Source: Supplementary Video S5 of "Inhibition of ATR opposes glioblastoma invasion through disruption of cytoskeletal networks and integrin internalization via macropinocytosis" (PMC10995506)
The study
The authors treat patient-derived human glioblastoma cells with inhibitors of the kinase ATR and examine cell movement, uptake of material from outside the cell, and the cytoskeleton, in culture and in mouse brain.

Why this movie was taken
It belongs to the experiments on the microtubule network. G7 primary glioblastoma cells transiently express EB1-GFP (green); EB1 binds the plus ends of microtubules and is used to follow their growth. Cells were given DMSO (control), an ATR inhibitor (VE822 or Bayer 1895344) or an MRCK inhibitor for 16 h before imaging. The file's caption and the frames do not say which treatment this cell had. Single panel: a 3D Imaris view with a bounding box and grid, from super-resolution (structured illumination) z-stacks. The stated frame interval is 2 s; the printed clock runs from 0 to about 65 s over 30 frames. Scale bar 10 µm.

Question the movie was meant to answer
Where are the EB1-GFP foci in the cell, and how, if at all, do they change position over about a minute?

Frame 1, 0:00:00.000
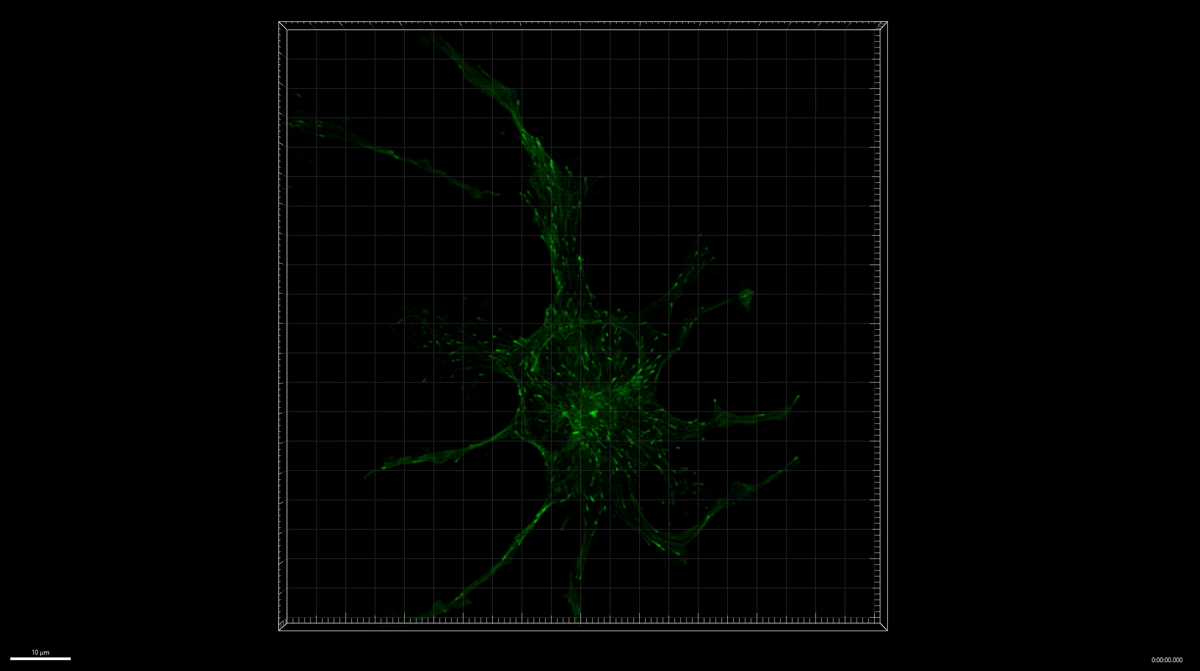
This glioblastoma cell organises its interior with microtubules, polar polymers whose minus ends are commonly anchored near the centrosome while their plus ends grow and shrink toward the periphery. EB1 recognises the GTP-like cap of a growing plus end and comes off as the lattice behind it matures, so each EB1-GFP comet marks a microtubule that is probably polymerising, and pausing or shrinking ends go dark. Growing ends help extend protrusions and lay tracks for vesicle transport, which is why the authors ask whether inhibiting ATR or MRCK alters them; this cell's treatment is not stated.

The cell holds many growing ends at once. Hundreds of short EB1 streaks radiate around a few bright foci in the cell body, probably the centrosomal organising region, beside a rounded, outlined area that is probably the nucleus. Comets also fill the broad main process and a fan-shaped extension on the cell's flank, so growth is not confined to the centre. The slender processes carry fewer distinct comets and more continuous, faint filaments, probably EB1-GFP weakly decorating bundled microtubule lattice, as happens when it is overexpressed. One still frame gives position and alignment; whether these ends advance, and which way, needs the following frames.

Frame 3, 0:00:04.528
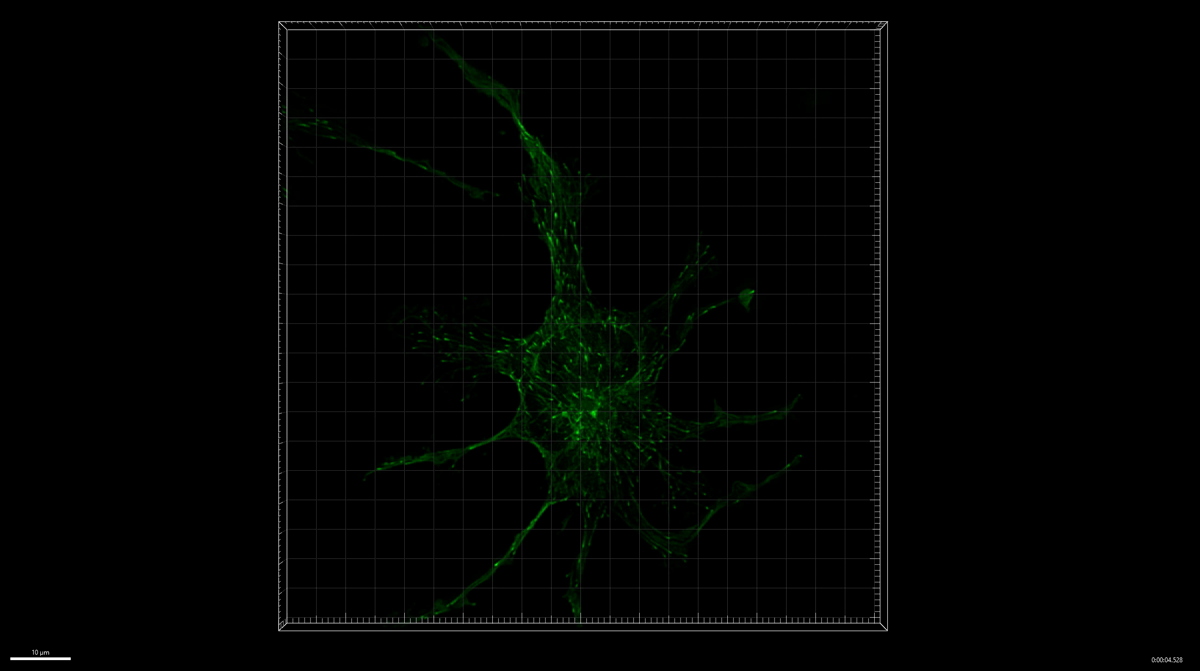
The microtubule plus ends are growing outward while the array they belong to stays put. Over these 4.5 s EB1 comets step away from the organising region along lines that fan into every process; of those that can be followed through the interval, more than nine in ten move outward, at about 0.3 µm/s. The bright foci, the probable nuclear outline and the processes hold their places, so this is polymerisation at individual ends rather than whole-cell movement. The rate resembles EB comets in HT-1080 cells (about 0.33 µm/s, PMC8606533) and exceeds that in control U87 glioblastoma cells (about 0.12 µm/s, PMC4350359).

The clearest ends run along narrow paths: one in the rightward process and one in the upper-right branch each gain about 2 µm toward the tip. In the crowded cell body many comets still cannot be paired with confidence.

Ends also stop growing: the bright EB1 spots on the side spur and at the tip of the rightward process fade, as expected if plus ends reach the membrane and pause or shrink, although leaving the focal volume would look similar. The faint filaments in the slender processes persist, fitting EB1-GFP on stable lattice.

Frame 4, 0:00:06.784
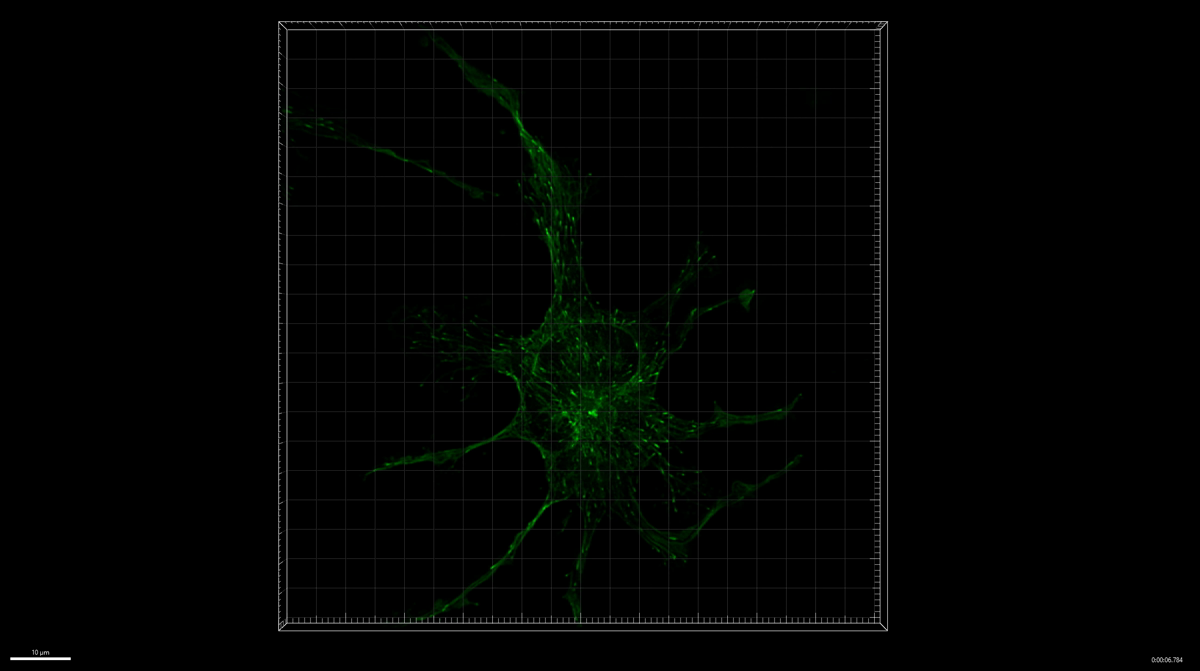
The microtubules keep polymerising away from the cell body over a fixed array. During these 2.3 s about 65 EB1 comets can be followed outward against a handful inward, in the main process, the flank fan, the upper-right branch and the thin region toward the curved process alike. The comet in the rightward process gains another 0.8 µm toward its tip and one in the curved process about 0.7 µm, or roughly 0.3-0.35 µm/s, so even the slender processes carry growing ends with their plus ends pointing distally.

EB1 also brightens modestly between the probable organising centre and the base of the rightward process, and along the adjacent nuclear margin, while the thin region farther out keeps about the same number of comets. A single-step change of this size can come from ends starting and stopping out of step or from focus, and need not mean that the cell is redirecting growth.

The bright foci stay in place, fitting convergence sites rather than individual growing ends. The EB1 signal at the upper-right process tip also stays, where an end may be held or repeatedly replaced.

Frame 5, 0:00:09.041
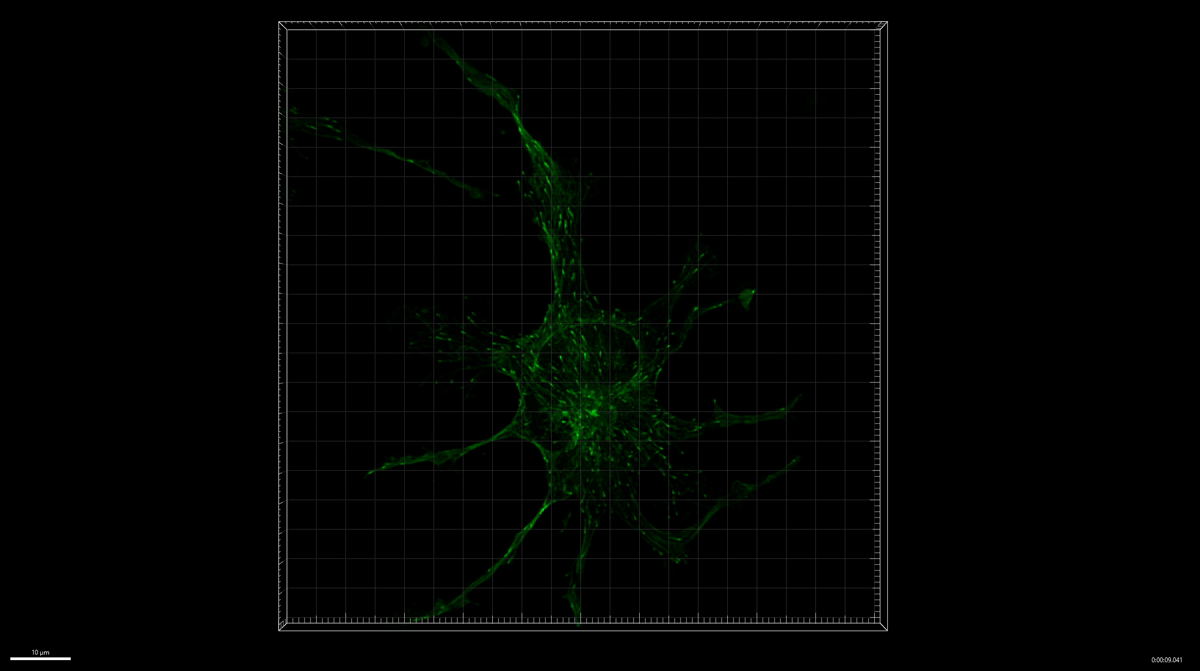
Outward growth continues in every sector, now most conspicuous on the nuclear side of the array. EB1 comets brighten over the probable nucleus, in the lower main process and across the flank fan, while those at the base of the rightward process dim, so their earlier brightening was brief. Direction does not change with brightness: about 63 comets can be followed outward and 4 inward, so the shift probably reflects which ends happen to be growing strongly and in focus at this moment.

Many of these ends overlie the probable nucleus. Since the nucleus excludes cytoplasmic microtubules, they probably grow above or below it and are projected onto it, passing from the organising foci toward the main process.

The comet in the curved process moves outward again, by about 0.8 µm (about 0.35 µm/s). EB1 also brightens again at the side spur, so another end may have reached it or a paused one resumed growth. The foci and process outlines stay put.

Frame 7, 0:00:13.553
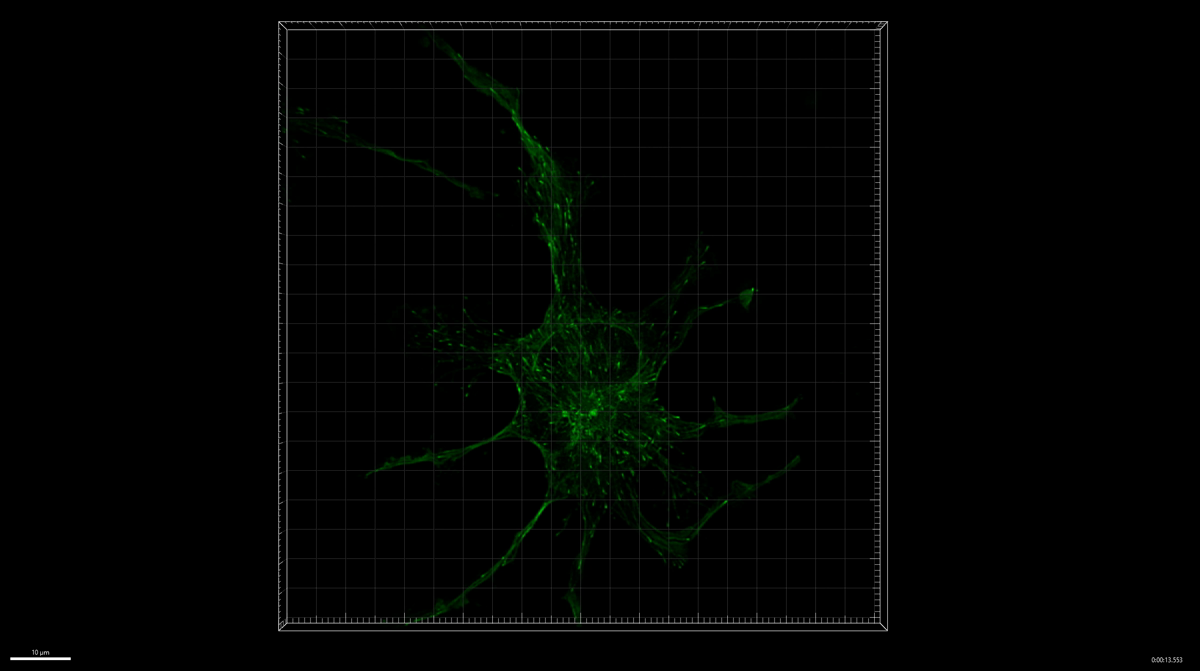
The cell keeps feeding growing ends outward within a stable radial array. EB1 comets over the probable nucleus and in the lower main process become dimmer, undoing their rise moments earlier, and the base of the rightward process dims and recovers. Meanwhile about 85 comets can be followed outward against 5 inward, at about 0.3 µm/s, so the brightness changes are fluctuations on top of steady outward polymerisation and do not show the cell steering growth.

In the outer arm of the curved process a bright comet advances about 1 µm away from the cell body in 2.3 s. In the upper-right branch the farthest comet gains about 0.8 µm in the same step and is now close to the tip. The flank fan has EB1 spots near its outer edge, so some ends grow right out to that margin.

Two bright foci about 5 µm apart persist while comets around them move away, strengthening their reading as sites where microtubules converge; EB1 alone cannot show whether both are centrosomal.

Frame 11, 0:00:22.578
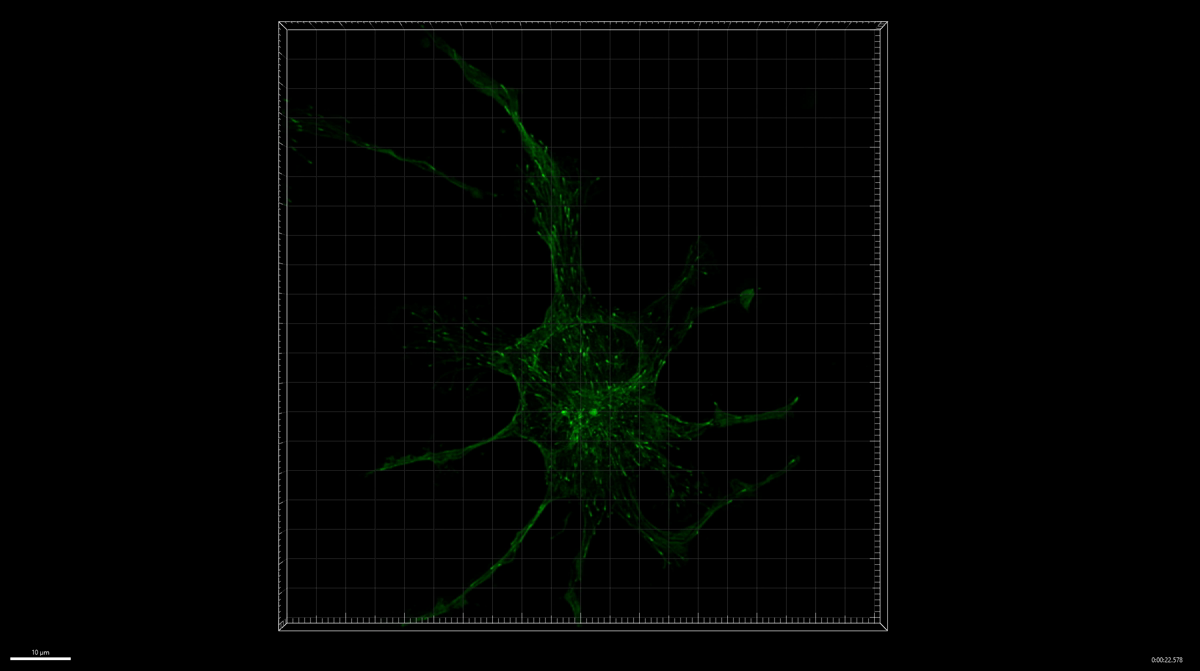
Single microtubules now grow the length of whole processes. The comet in the outer arm of the curved process keeps going, about 3.4 µm in these 9 s (near 0.4 µm/s), as far as the small triangular widening along that process, and a second comet follows behind it. In the rightward process the end that has been advancing since the start reaches the tip, where EB1 brightens and remains to the end of the interval: an end arriving, then probably being held near the membrane. The fan sends several ends 3 µm or more toward its margin. Altogether about 100 comets can be followed outward and 5 inward.

Growth also ends at tips. At the upper-right process tip EB1 fades within about 2 s and stays dim, so the end that seemed held there has probably paused or shrunk, and the comet near the end of the neighbouring branch fades as it reaches the edge. No process clearly extends or retracts with these changes.

Of the two bright foci, the one nearer the rightward process stays brightest throughout. The other weakens, then recovers, in exactly the same place. The steady one is the better centrosome candidate; the other may be a second convergence site.

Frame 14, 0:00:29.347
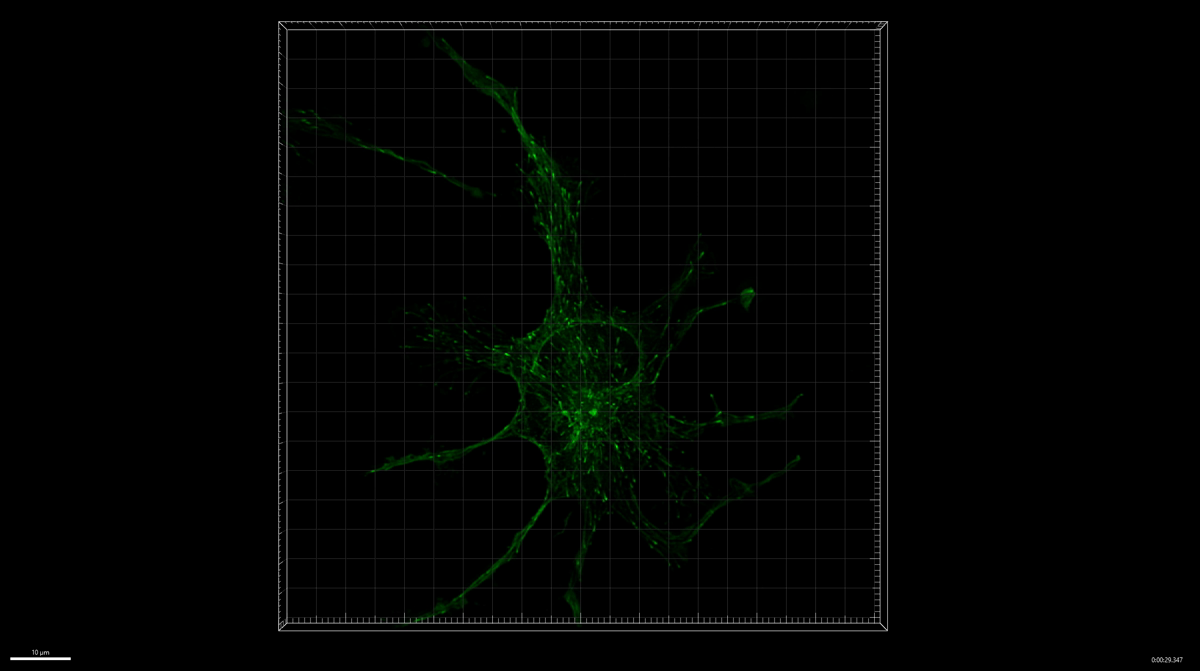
A growing end now pushes up the side spur. Its EB1 cap dims in mid-course but climbs about 1.3 µm over these 7 s (0.2 µm/s), trailing a newly labelled filament behind it, so a microtubule is being built into a protrusion that held only a short stub. Tips elsewhere switch independently: EB1 at the rightward process tip fades to less than half, as growth there probably pauses, while the upper-right process tip regains a strong signal, so tips can recover growing ends within seconds. None of the larger processes clearly lengthens, so plus ends arriving at a tip are not enough to move it on this timescale.

A comet near the end of the adjacent upper-right branch advances outward by about 1 µm in the last 2.3 s. In the main process many comets run along its axis toward the far end, as expected if microtubule bundles guide growth; about 110 comets across the cell can be followed outward and 5 inward.

The focus nearer the rightward process stays bright, while its partner dims and partly recovers without moving. The steady one remains the centrosome candidate.

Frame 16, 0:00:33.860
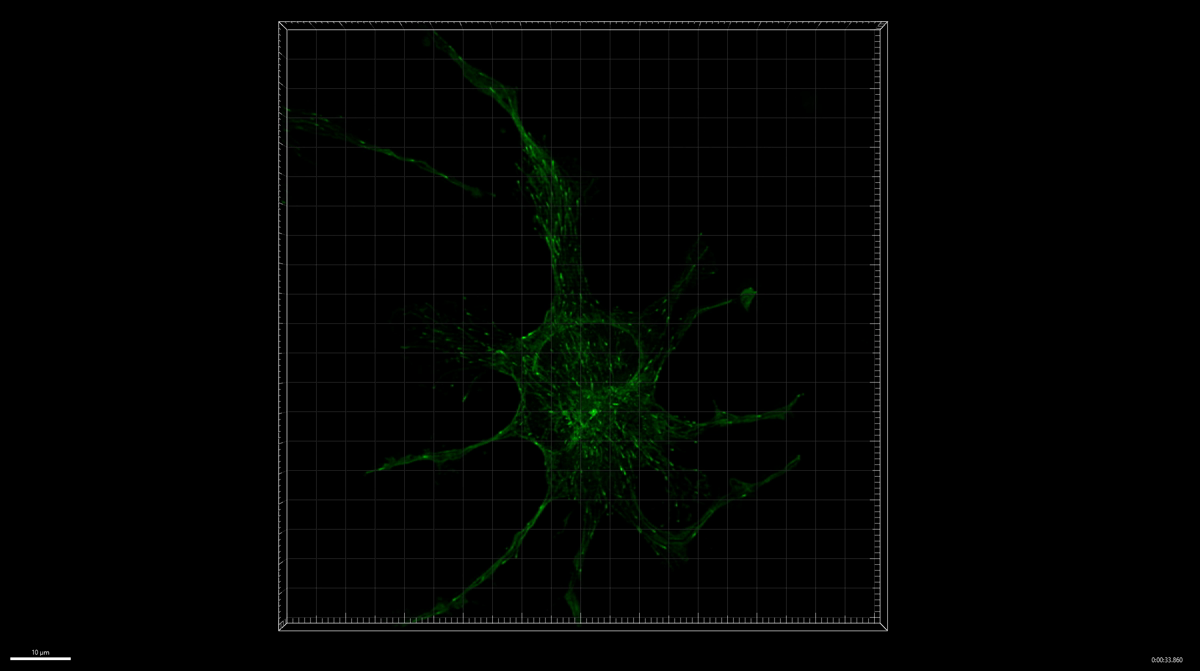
One microtubule now shows growth, loss of its cap and shortening in sequence. In the side spur, EB1 at the end dims as the end stops advancing, and within the next 2.3 s the labelled filament shortens by about 1 µm and dims: probably a catastrophe, with the polymer shrinking back out of the spur. Whether the membrane follows cannot be seen with this label.

In the upper-right branch, the EB1 comet advances roughly another 0.9 µm toward the tip in 2.3 s (about 0.4 µm/s), then dims to a faint filament end by the close of the interval. It probably ran into the membrane and paused, although it could have left focus. EB1 also fades at the neighbouring process tip.

Growth continues elsewhere, with about 85 comets followed outward and 5 inward. Beside the flank fan an end that had been nearly stationary resumes and gains about 1.3 µm, and comets line up radially between the steady focus and the curved process. Those in the main process dim slightly. The steady focus persists, still fitting a centrosome; its partner is dimmer but keeps its place among the surrounding streaks.

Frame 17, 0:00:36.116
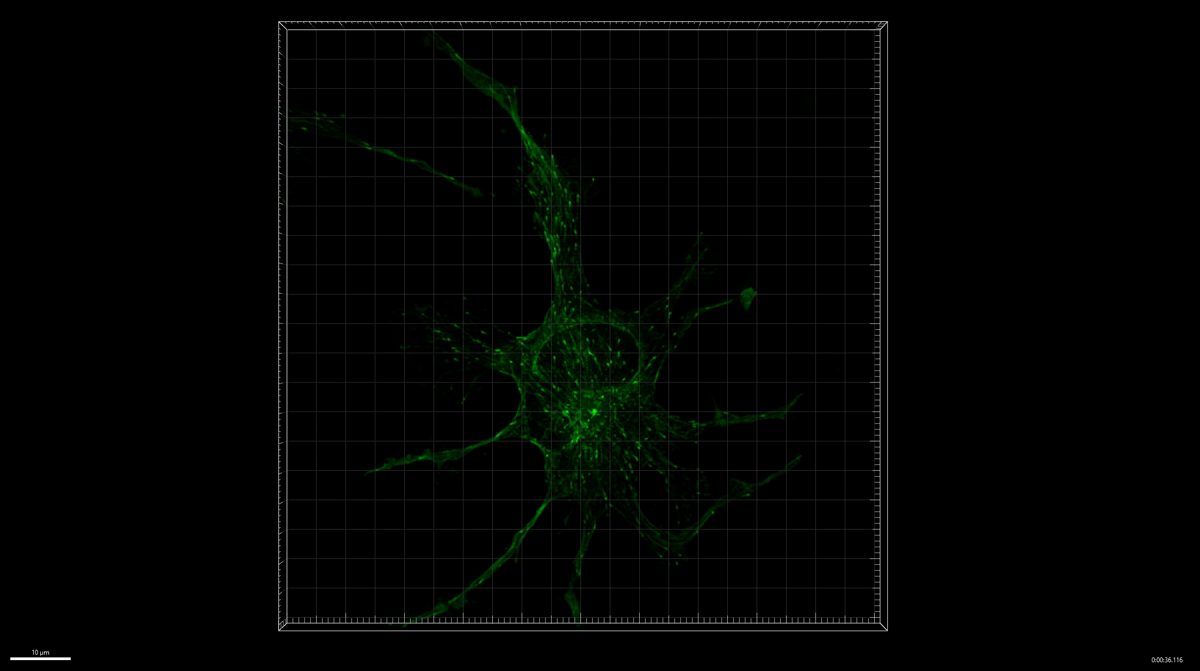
The cell keeps its radial growth running, and the flank fan brightens most in this interval. Its EB1 comets point along the fan and step away from the cell body, so several ends there are growing together, and EB1 also brightens over the probable nucleus. Given the earlier reversals, one interval cannot show that either increase will last. About 70 comets can be followed outward and 3 inward.

The side spur loses most of what remained of its labelled filament, leaving only a thin trace. This fits the microtubule there continuing to shrink, while the process that bears the spur stays unchanged.

The comet beside the fan creeps outward by only about 0.4 µm while dimming, as if its cap is shrinking and growth is slowing, though a focus change could do the same. Comets toward the end of the upper-right branch fade without visible retraction, and EB1 spots remain just outside the curved process's convex edge, so some ends reach the thin margin beyond the bundle.

The second focus is brighter again in the same place. That constancy makes a chance cluster of growing ends unlikely and favours a real convergence site, weaker than the steady focus.

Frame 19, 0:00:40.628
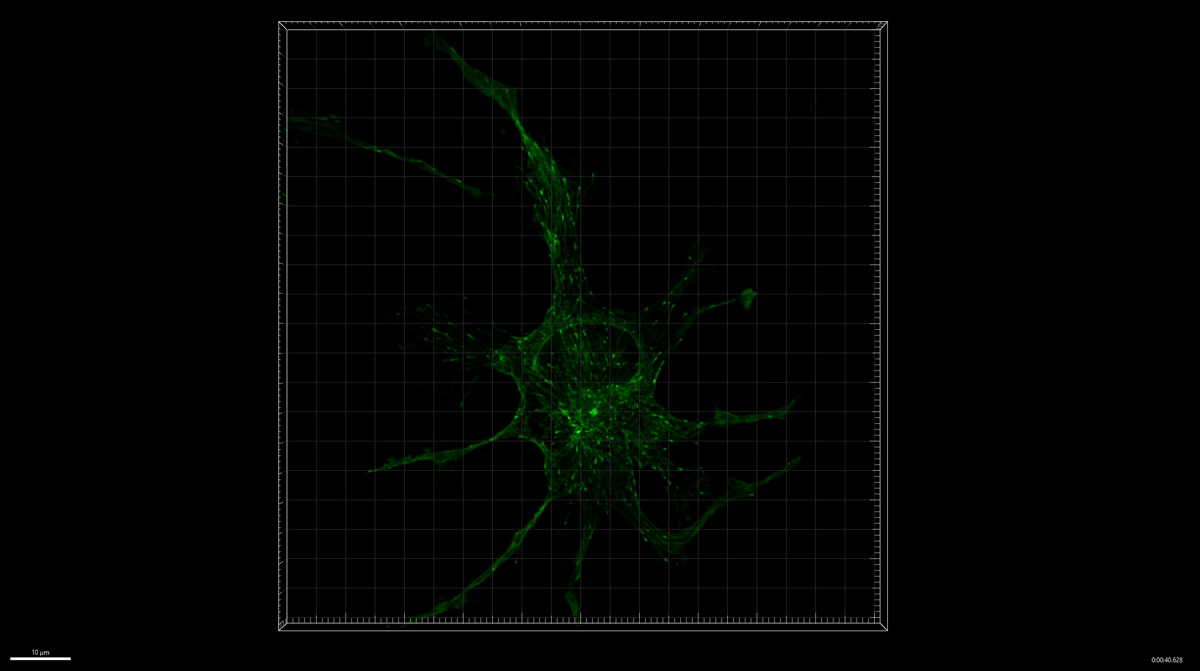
The cell again shifts where its visible growing ends are concentrated, without rebuilding the array or changing their direction: about 96 comets can be followed outward and 4 inward. The flank fan's EB1 comets stay prominent for about 2 s, then dim together, and those over the probable nucleus fall back too, so neither increase lasted. EB1 rises instead along the nuclear margin toward the rightward process and in the thin sector toward the curved process. Since nearby sectors rise and fall together within one time step, a focus shift may contribute.

Elongated comets persist beside the nucleus at the base of the upper-right branch and keep moving into it, some by about 1.5 µm. EB1 also reappears farther along that branch, so its earlier fading was not permanent loss of growth. The faint filament at the rightward process tip reaches perhaps 1 µm less far, a brief shrinkage or just dimmer lattice.

A bright cluster about 4 µm from the steady focus now outshines the partner focus. The partner dims but stays where it was, so the new cluster, which lies elsewhere, is more likely a passing group of growing ends.

